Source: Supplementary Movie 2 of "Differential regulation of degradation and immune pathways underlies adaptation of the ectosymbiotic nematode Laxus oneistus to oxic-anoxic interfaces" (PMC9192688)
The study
Laxus oneistus lives in shallow-water sand in Belize, coated by a sulfur-oxidizing bacterial symbiont, where it meets both oxygen-containing and oxygen-free, sulfide-containing layers. The authors incubate batches of freshly collected worms in seawater with different amounts of oxygen, with or without sulfide, and compare gene expression, proteins and lipids. They also film batches of worms to record their behaviour and appearance.

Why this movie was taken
It shows one batch of 50 worms at the beginning (T0) of the incubations. The other movies show batches after 1 day in anoxic sulfidic or oxic seawater, or after 6 days in anoxic seawater. Single panel, with no fluorescent marker and no label, clock or scale bar in the frames. The worms are wild-collected and described as bright white. The frame interval, playback speed, magnification and the oxygen level during filming are not given.

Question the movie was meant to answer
At the start of the incubations, what do the worms look like, do they move, and how are they arranged relative to one another?

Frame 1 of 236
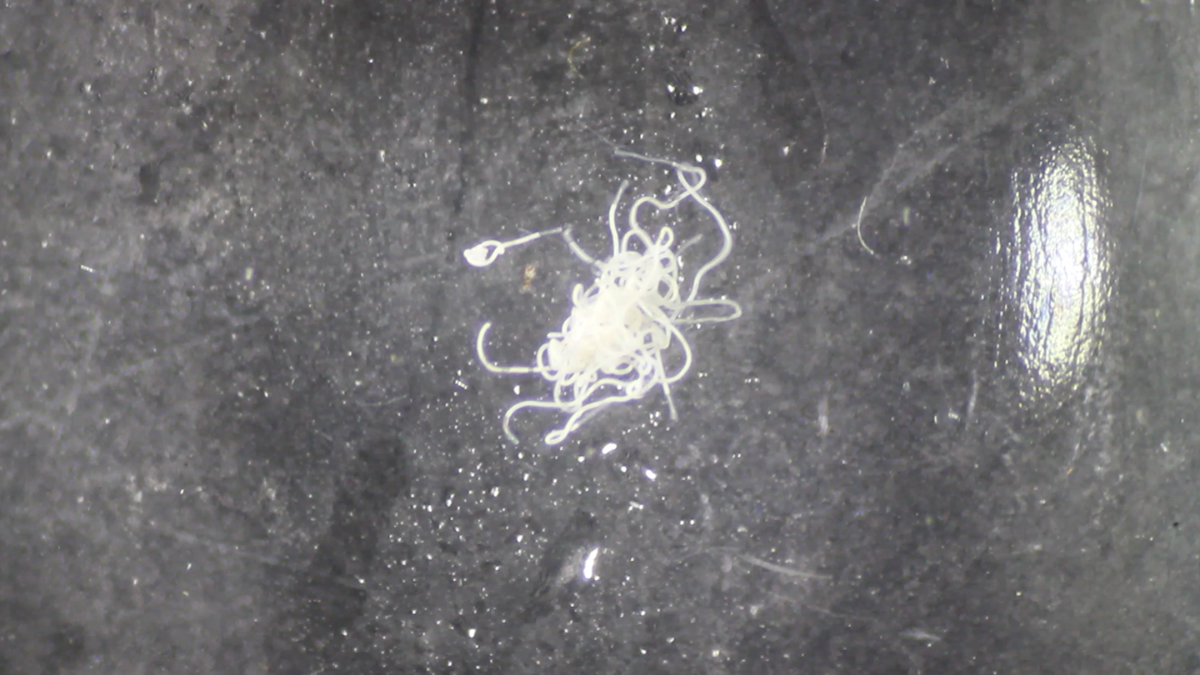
Each white thread is a Laxus oneistus worm wearing a coat of sulfur-oxidizing bacteria. From other work, this coat is a single layer of one symbiont type, attached with the help of secreted lectin and leaving an anterior region bare, up to a tenth of the body in males (PMC3294214). The bacteria oxidize sulfide to fix carbon and store elemental sulfur in globules that scatter light, which is why the worms look white without any label. By moving between sand layers, the worm is thought to give them access to sulfide and to oxygen, although sulfide can poison its own mitochondria. The experiment asks how the animal itself copes as oxygen and sulfide change, and this batch sets the starting point.

At T0 the worms are bright white along most of their length, consistent with a dense, sulfur-rich coat. Several free ends fade to translucent grey, probably the symbiont-free heads. Most of the batch is knotted into one cluster, with loops and ends reaching out, while one worm lies coiled beside it, its pale tip close to that of a clustered worm. Both postures match reports that extracted L. oneistus curls around its own body or around neighbours, an instinct for touch (thigmotaxis), with only the front end protruding (PMC3294214). One frame cannot show movement, nor whether these particular worms gathered actively, snagged on each other or were pipetted together.

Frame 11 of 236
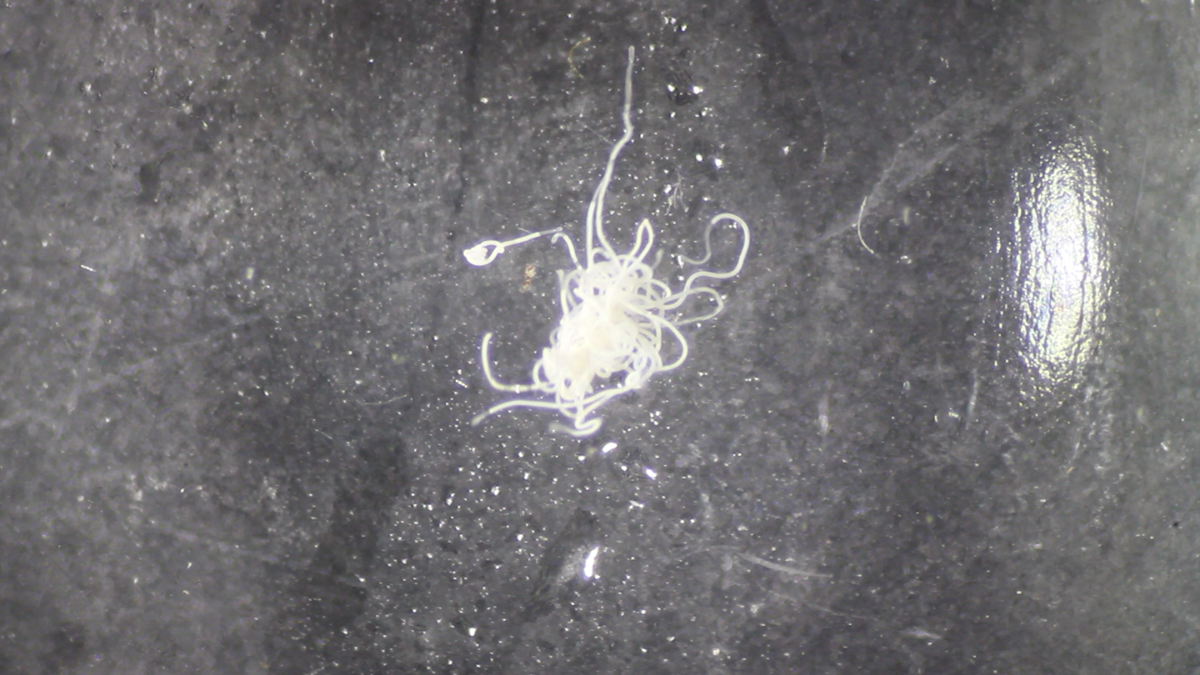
The worms are alive and actively bending, which the first frame could not show. Two neighbours whose free ends were hooked together above the cluster come apart in a quick movement that blurs the crossing. One then straightens, swinging its thin, pale end away from the group, while the other curls back toward it more slowly. At the opposite edge, a hooked worm straightens and its neighbour refolds. These bends differ in timing and direction, so muscle rather than water flow probably drives them.

Nematodes have only longitudinal body-wall muscles, which bend the body by shortening one side against internal fluid pressure. This takes ATP, so neuromuscular function and energy supply are evidently intact at T0.

No worm leaves: the ends sweep while the bodies stay held in the knot, by entanglement, mucus or active coiling. The coiled worm outside barely moves, though the clustered tip near it bends. The coats stay equally white.

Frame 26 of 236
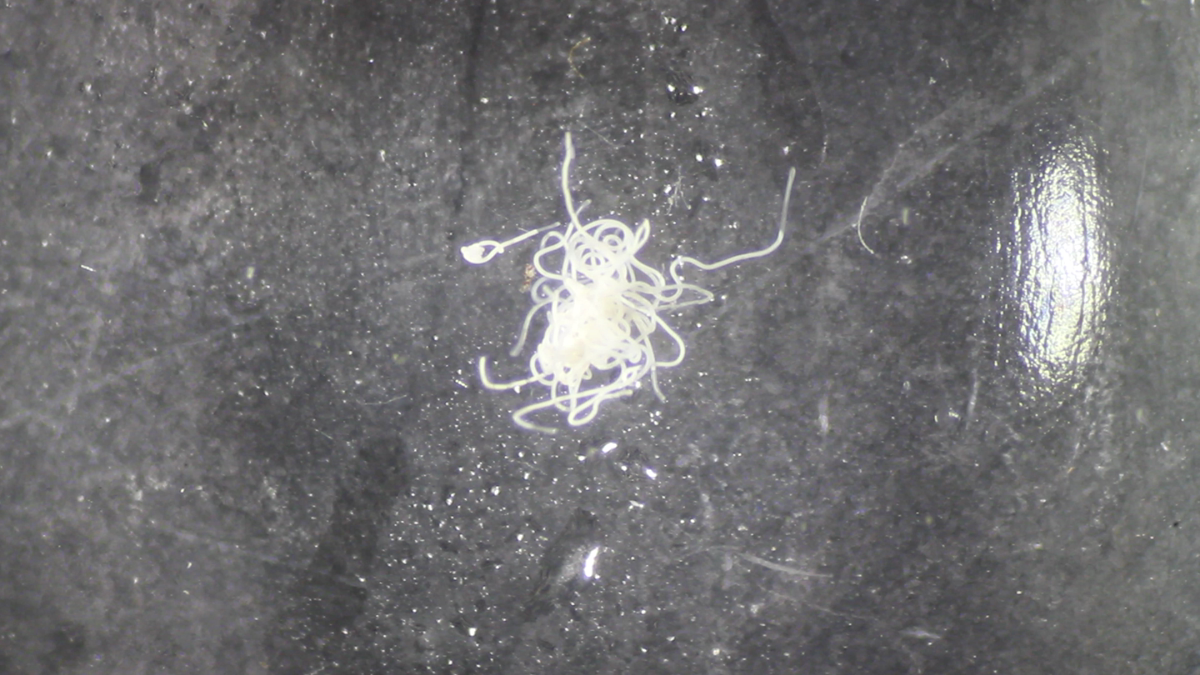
The worms move lengthwise as well as bend. The upright worm that had straightened away from the group draws steadily back toward the knot, its exposed length shortening by about half. Its tip slides down toward a kink that moves much less, so the body seems to retrace its own path. That suggests backward crawling by a muscle wave, although buried neighbours could be pulling it. Either way, at least this worm can slip through the knot, so mucus probably does not glue it firmly in place.

Its former partner does the opposite: the looped end uncurls rapidly, its tip blurring, then holds extended with only slow bending. Muscle on the outer side of the curve probably shortens while the inner side relaxes, helped by internal pressure and an elastic cuticle.

Other ends emerge from the cluster's sides, and a lower one folds into a hook. Activity is thus spread among worms and uncoordinated, yet none departs. The coiled outsider remains nearly still, and the white coats look unchanged.

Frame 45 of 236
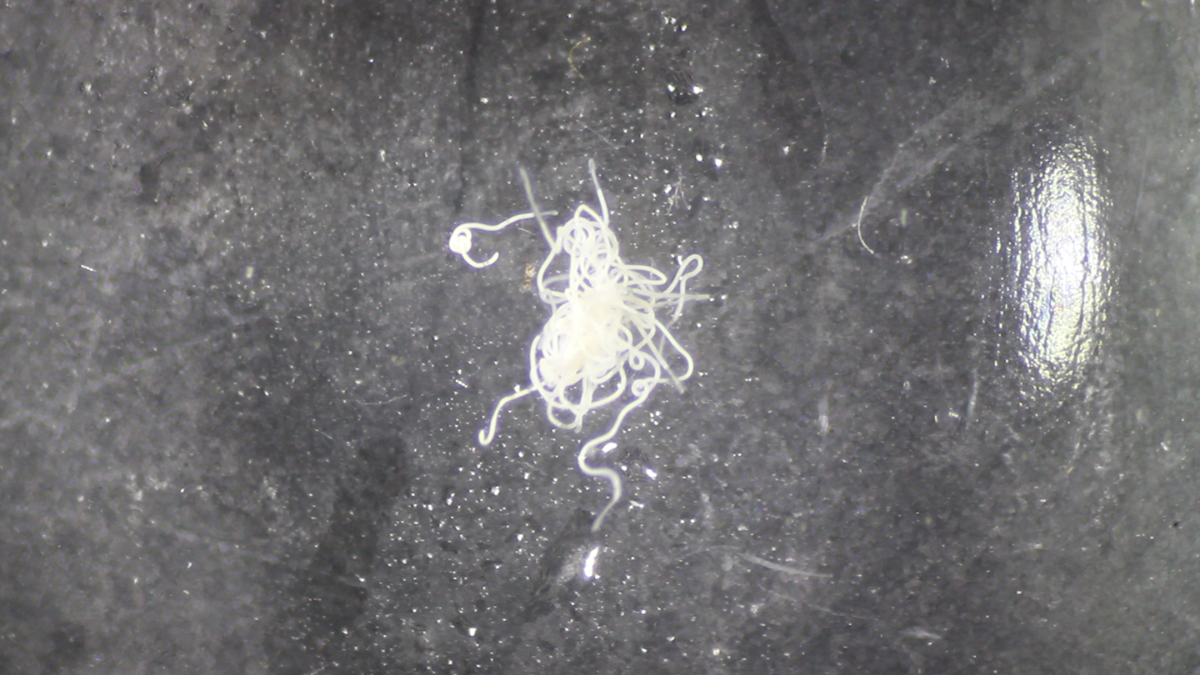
Worms keep feeding in and out of the knot, and one now travels outward in waves. At the lower edge a body first loops, then sends out a pale end that lengthens steadily into an S-shaped stretch well beyond its neighbours. Alternating dorsal and ventral muscle contraction probably makes these bends, as in other nematodes. If the pale leading tip is the symbiont-free head, this is forward crawling, with the rear still held in the tangle.

The long extended worm does the reverse: it bends slowly, then whips inward and refolds into a loop against the cluster. Reaching out therefore need not lead to departure, though recoil, entanglement or active return could each explain it. The upright worm kinks and swings aside while another end emerges beside it.

The coiled outsider was resting, not incapacitated: it loosens its coil and frees a curved end, while its thin opposite end still reaches the cluster. Coats remain uniformly white.

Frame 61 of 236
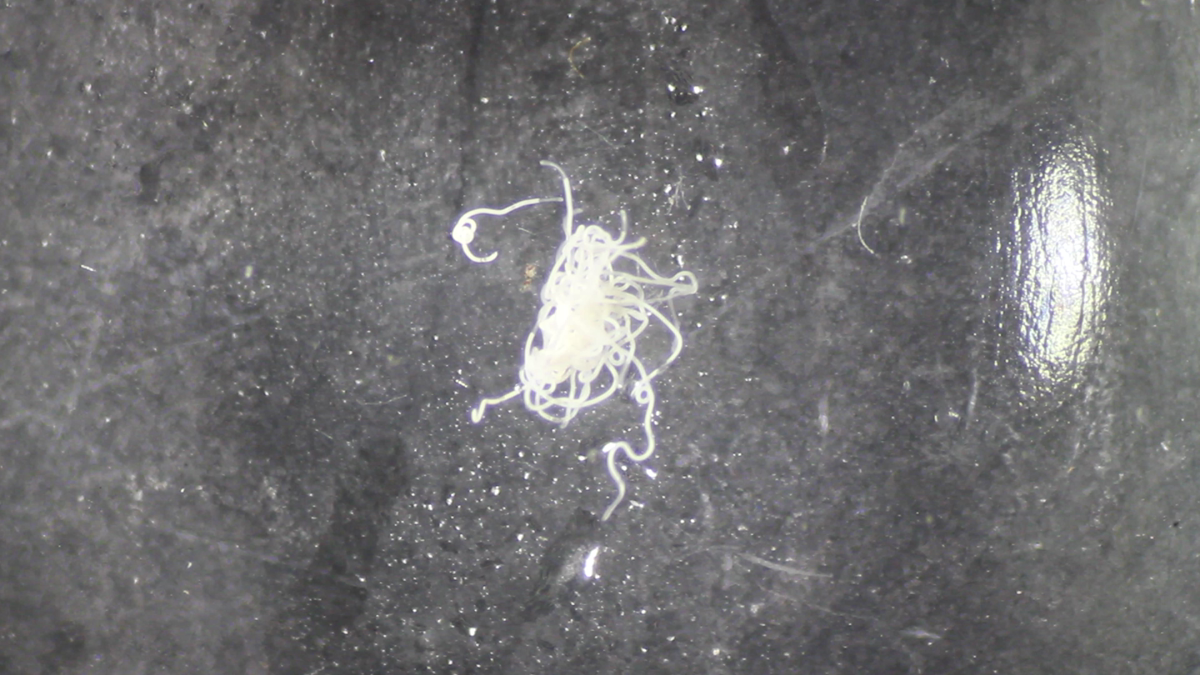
The worms now pull inward more than they reach out, so the knot tightens. The upright worm beside the outsider completes the withdrawal it began earlier: its end slides steadily down until it disappears among its neighbours, and a bulging loop there is drawn flush. A thin end on the opposite flank also withdraws, and the lower hooked worm shortens its reach. Longitudinal muscle probably drives backward crawling, though shifting neighbours could haul passive bodies in.

The wave-making worm stops advancing. Its tip barely moves and then retreats slightly, while the bends behind it sharpen. Muscle contraction here folds the body rather than moving it forward, perhaps because its rear is held and the smooth dish offers little of the grip that sand grains would.

The end that had emerged beside the upright worm is now the upright one. It first straightens head first, its translucent, symbiont-free front ending abruptly where the white coat begins, then sweeps quickly across, slows and curls its tip over the outsider's own pale head. Whether they touch is unclear, and the outsider hardly reacts. Because L. oneistus is known to curl around others by thigmotaxis (PMC3294214), clustering may well be partly active, but snagging remains possible.

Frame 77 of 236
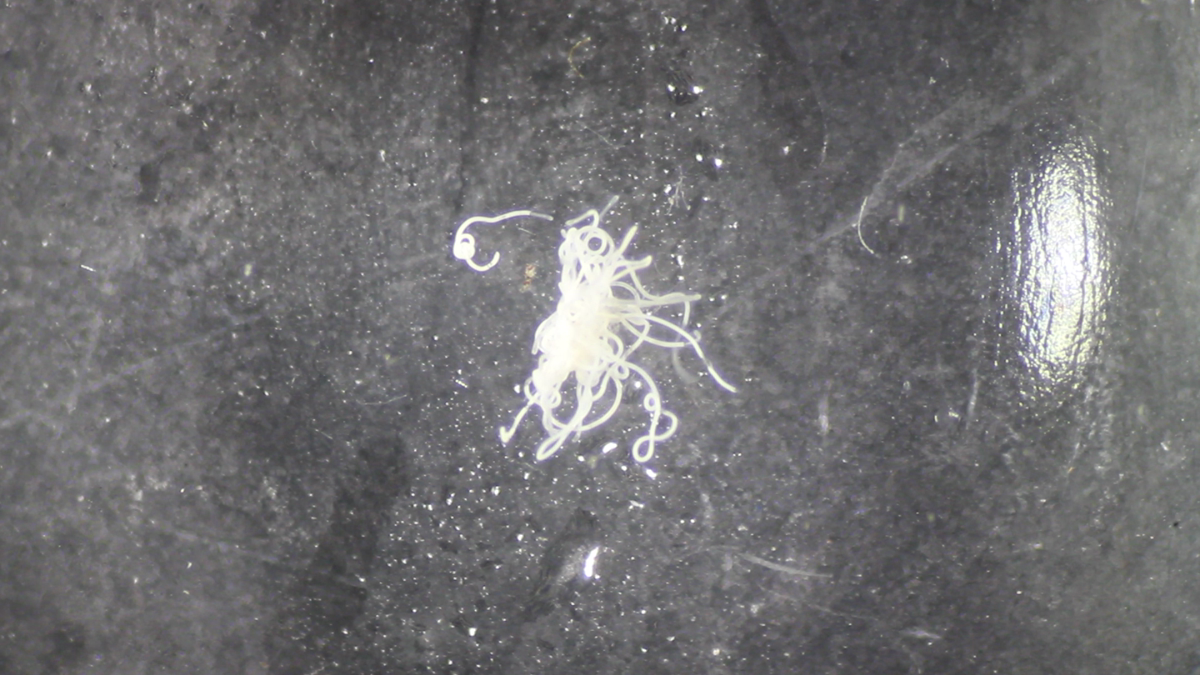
The tightening was brief: the knot now opens into a fan of ends and loops, while its core still holds. On the flank away from the outsider, an arched worm whips its end outward, blurring, then holds it extended and slowly bends it. A quick muscle contraction, perhaps aided by elastic recoil of the bent body, could release it this way. A short dark break behind its white tip travels with the body, possibly a gap in the bacterial coat.

The wave-making worm instead folds back on itself, its pale tip returning toward the knot until the body forms a figure-eight. Strong bending on one side, with the rear held, probably turns its advance into coiling.

The upright worm straightens, draws down and folds against the cluster, while a neighbouring loop tightens into a ring. This leaves the outsider's pale end clearly separate. Any contact was therefore neither a lasting mucus bond nor enough to recruit the outsider, which stays coiled and almost still.

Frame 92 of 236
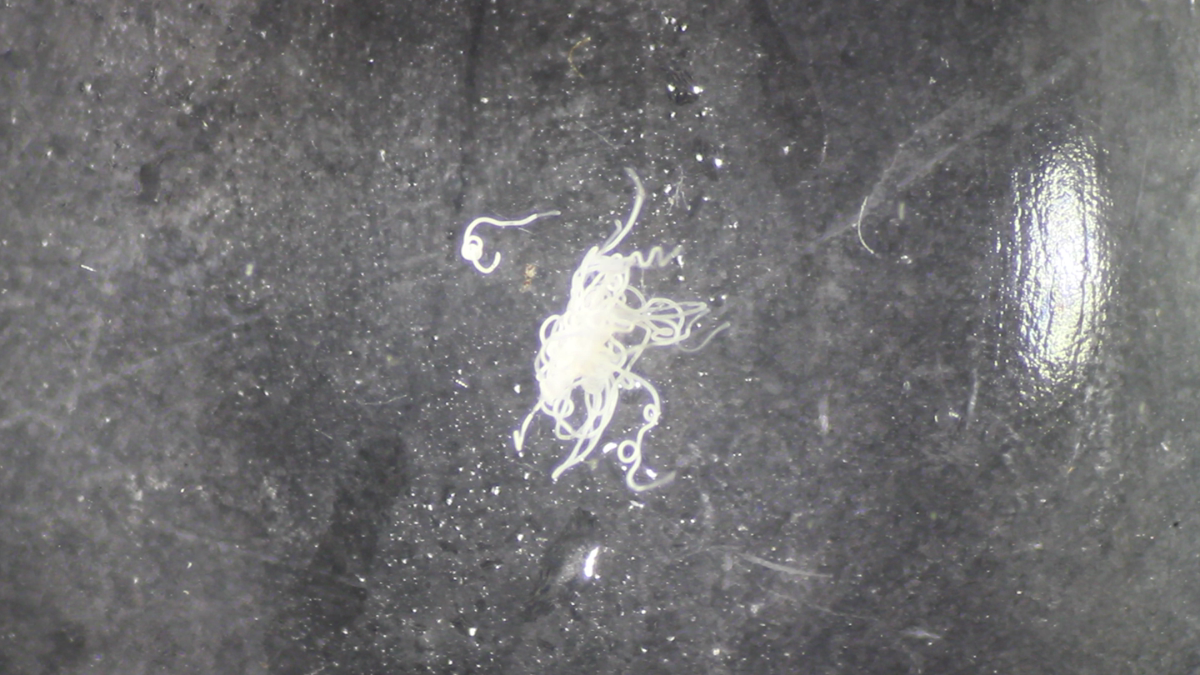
The knot loosens in some places and tightens in others, because individual worms keep switching between reaching and coiling. At the edge nearest the outsider, a folded end flicks over and away from it, blurring, then lengthens more slowly and finally bends its pale tip back toward the outsider's side. The quick start fits sudden contraction or released elastic strain, and the slower lengthening suggests the body is sliding out of the tangle; the late bend back shows the first swing was not a lasting withdrawal.

Next to it another worm throws its free end into a tight coil that opens into a zigzag of several short bends. Such closely spaced reversals probably reflect dorsal and ventral muscles contracting alternately along the body, although a helix seen from the side would look similar. Despite them, its tip makes little headway.

The long extended worm on the far flank whips back and curls, while its neighbours fold into loops. The figure-eight worm frees its pale end and sweeps it outward but keeps a small ring behind it, so its coiling was reversible and local. The outsider barely shifts, and the coats stay white.

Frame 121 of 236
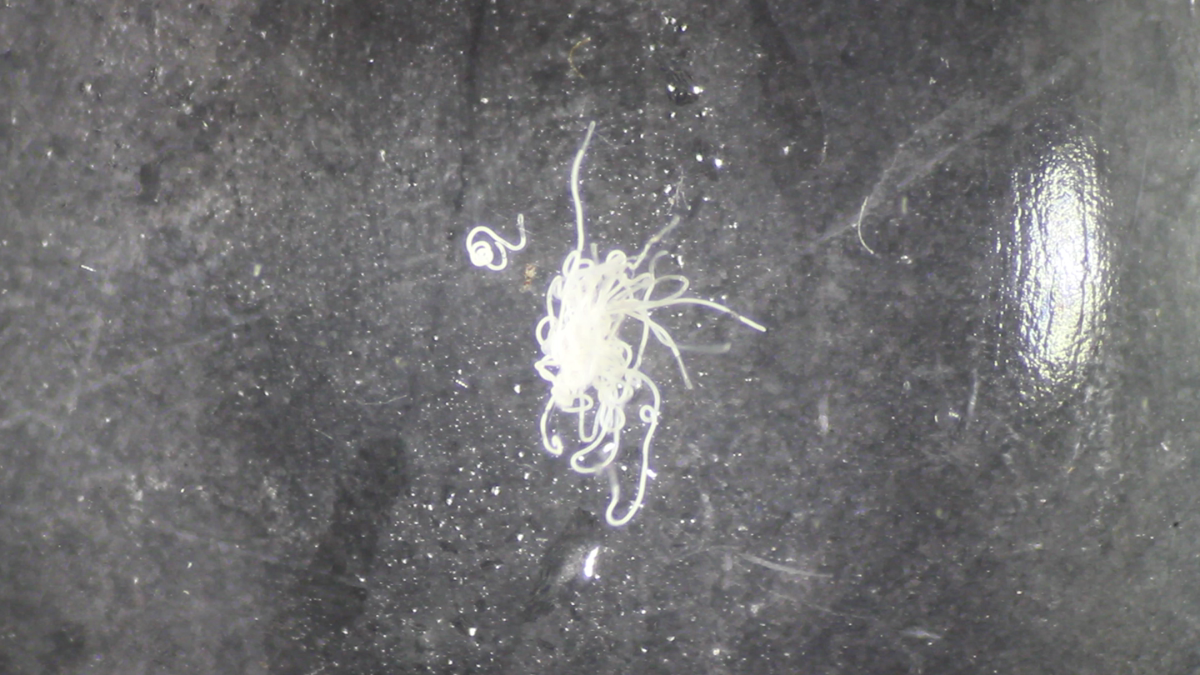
The batch stays mobile but tethered: worms at the top and far flank extend while those below curl in. Beside the outsider, one worm bends over, swings back, hooks its tip, then straightens and lengthens well beyond its earlier reach. More body emerging from the knot suggests forward crawling, although straightening adds some of that reach. Its zigzag neighbour keeps its tight bends for most of the interval before relaxing into shallow waves, so the bent posture was reversible, not a fixed kink.

On the far flank, the worm with the dark break extends again and holds. The break stays behind the same white tip, strengthening the idea of a local coat gap.

The wave-making worm opens its larger ring into a long hairpin, its pale end turning back toward the knot; the smaller ring persists. Nearby straight ends curl into hooks. The outsider slowly bends its pale end into an S, so it is active without approaching the group. No worm departs.

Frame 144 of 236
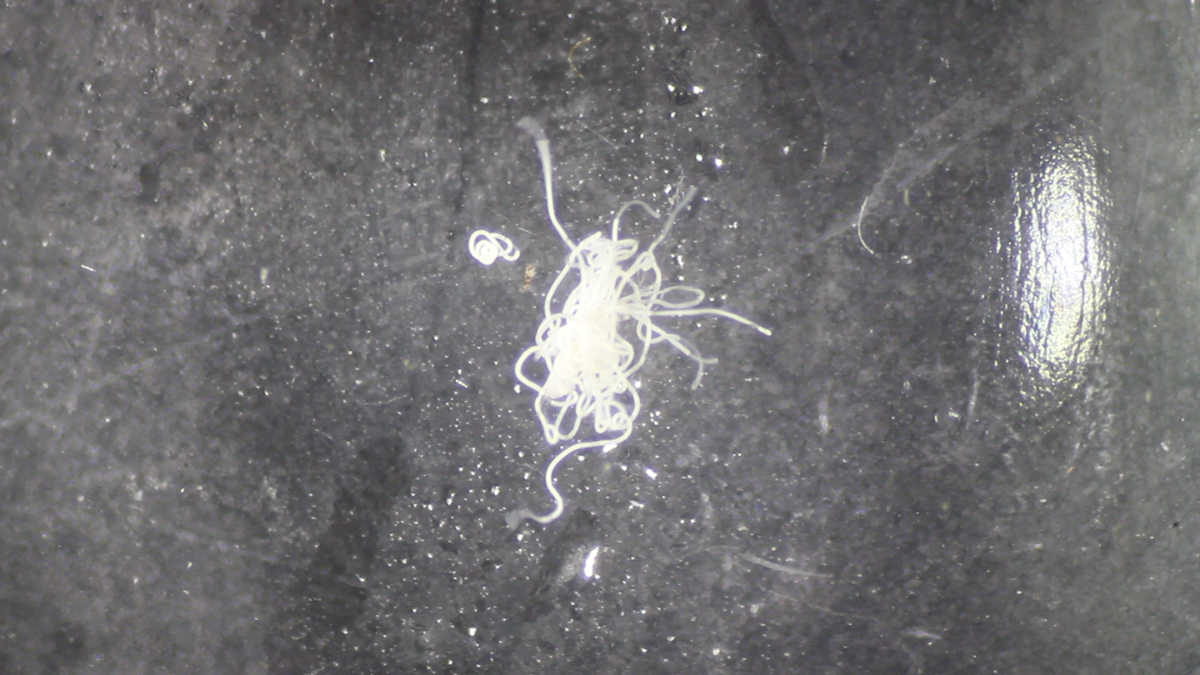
The lower wave-making worm reverses its fold by a fast, local uncurling. Its hairpin opens as the pale tip swings outward, then the body takes on an S-shape and sweeps more slowly toward the outsider's side. The quick phase fits contraction on the outer side of the bend, and the S-shape suggests alternating dorsal and ventral contraction. The small ring persists and ends up against the knot, so this part of the body stays folded while the free part keeps moving.

The long worm beside the outsider arches over, forms an S and straightens again. As its bend comes close, the outsider draws its pale end into a compact coil and stays coiled after the neighbour swings away. Nematodes commonly withdraw from touch, but contact is not resolved here and the timing could be coincidence.

On the far flank, one pale end flexes repeatedly while the worm with the dark break holds nearly still, so activity remains individual. No worm departs, and the coats remain white.

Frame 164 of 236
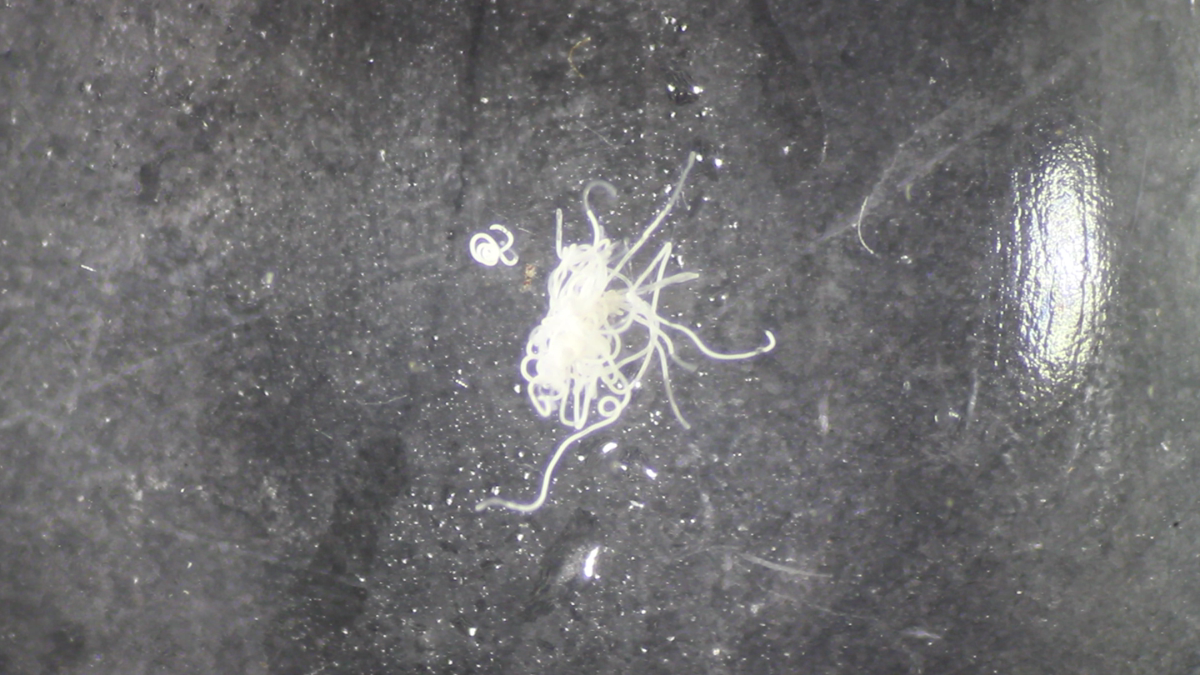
The worm beside the outsider now gives the clearest test of whether contact alone binds these animals, and it seems not to. Its free body bends rapidly across until it overlaps the outsider's coil, rests there briefly, then swings back and shortens to a stub at the knot. The shortening is probably backward crawling, though buried neighbours could be hauling it in. The outsider stays put and its outer loop opens slightly afterward, so it is neither snagged nor recruited. This weakens the earlier idea that a neighbour's approach made it coil, although the bodies may have crossed at different depths.

Elsewhere, the far-flank worm with the dark break curls its tip into a hook and holds it, showing that muscle can bend the front or rear end alone. Below it, a forked end springs outward and lengthens. At the top, an arched worm straightens then hooks while its neighbour extends. The lower worm's S opens into shallower bends as it reaches farther, yet its small ring persists. No clustered worm departs, and the coats stay white.

